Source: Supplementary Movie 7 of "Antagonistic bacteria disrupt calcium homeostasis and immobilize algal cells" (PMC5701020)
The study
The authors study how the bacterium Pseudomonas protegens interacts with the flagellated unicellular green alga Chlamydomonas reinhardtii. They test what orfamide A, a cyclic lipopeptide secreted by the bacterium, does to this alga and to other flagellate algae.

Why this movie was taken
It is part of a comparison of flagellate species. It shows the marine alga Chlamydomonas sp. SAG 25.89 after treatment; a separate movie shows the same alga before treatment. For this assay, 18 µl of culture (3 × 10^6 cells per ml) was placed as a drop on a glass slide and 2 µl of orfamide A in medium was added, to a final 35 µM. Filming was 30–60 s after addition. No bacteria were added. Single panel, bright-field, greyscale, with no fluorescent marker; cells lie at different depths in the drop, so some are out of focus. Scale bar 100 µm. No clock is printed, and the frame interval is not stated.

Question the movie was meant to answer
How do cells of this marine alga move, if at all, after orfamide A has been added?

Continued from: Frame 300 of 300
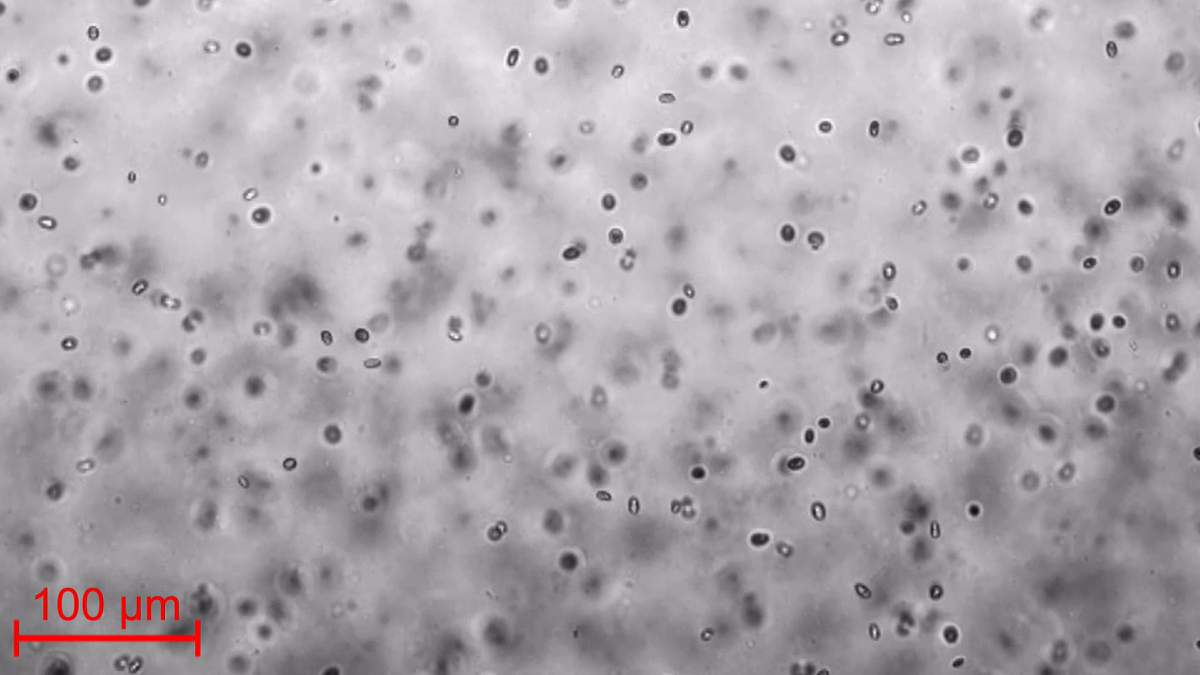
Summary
Chlamydomonas* sp. SAG 25.89 swims when dynein in its two anterior flagella drives a coordinated, Ca2+-tuned beat. In *C. reinhardtii*, orfamide A disrupts Ca2+ homeostasis, causes loss of flagella and immobilises cells (PMC11009677). Filming began 30–60 s after addition; the frame interval is unknown, so I give frame numbers. Throughout frames 1–300, most in-focus cells behaved as passive particles: those near the centre stayed almost fixed and those farther out spread slowly outward, while most blurred cells streamed together toward the upper edge. A minority, about twenty fast runs in all and roughly two at a time, swam far beyond this drift. One cell probably crossed the whole field from the right edge to the left (78–152), and another ran about 330 µm from lower to upper edge (214–260). Others swam before frame 60, between 164 and 225 and from 270 to 300, so fast swimming never lapsed for long and I saw no progressive paralysis. Several cells stopped and started again. Others crept for many frames, perhaps beating weakly. Bodies stayed visibly intact, without mass lysis or clumping.

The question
Most cells do not swim visibly after orfamide A; fluid carries them. About 85% of in-focus detections moved less than about 1 µm per frame, against about 3% in the untreated movie of the same alga, where neighbours swim in independent directions. If both were sampled alike, motility has dropped greatly. Immobility is not universal: a few cells swim at up to about 10 µm per frame from start to end. The movie therefore answers how cells move clearly for the passive majority and the fast few, and only partly for the slow movers, because flow at other depths can imitate weak beating. It cannot show that flagella were lost or that Ca2+ rose, and no solvent-only movie of this species is available, although the authors filmed one for *C. reinhardtii*.

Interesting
First, rare cells swim strongly among immobile neighbours. Since nearly all swim without treatment, this probably reflects uneven exposure, or differences in membrane or Ca2+ response. I am sure of the variation but not of its cause. Tracking the same cells before and after a dose series, with a Ca2+ indicator, would test this.

Second, some stops are reversible. A small swimmer halted near frame 140 without visible obstruction, turned in place, left at about frame 152, paused again near 175–179 and swam on to the left edge. A second cell, still from about frame 132, also set off near 152. In these cells the flagella must have been stalled or idle and not shed. I am fairly confident of both, but most cells never moved, so deflagellation may still explain them. High-speed phase-contrast imaging, fixed-cell flagella counts and washout would distinguish these.

Third, sharp cells spread outward from a fixed centre while the blurred layer streams one way across the field. Evaporation could drive this, or surface-tension gradients, since orfamide A is amphiphilic. I am confident of layered flow but guessing its driver. Beads in sealed and open drops, with and without orfamide A, would separate these and correct motility scores for drift.

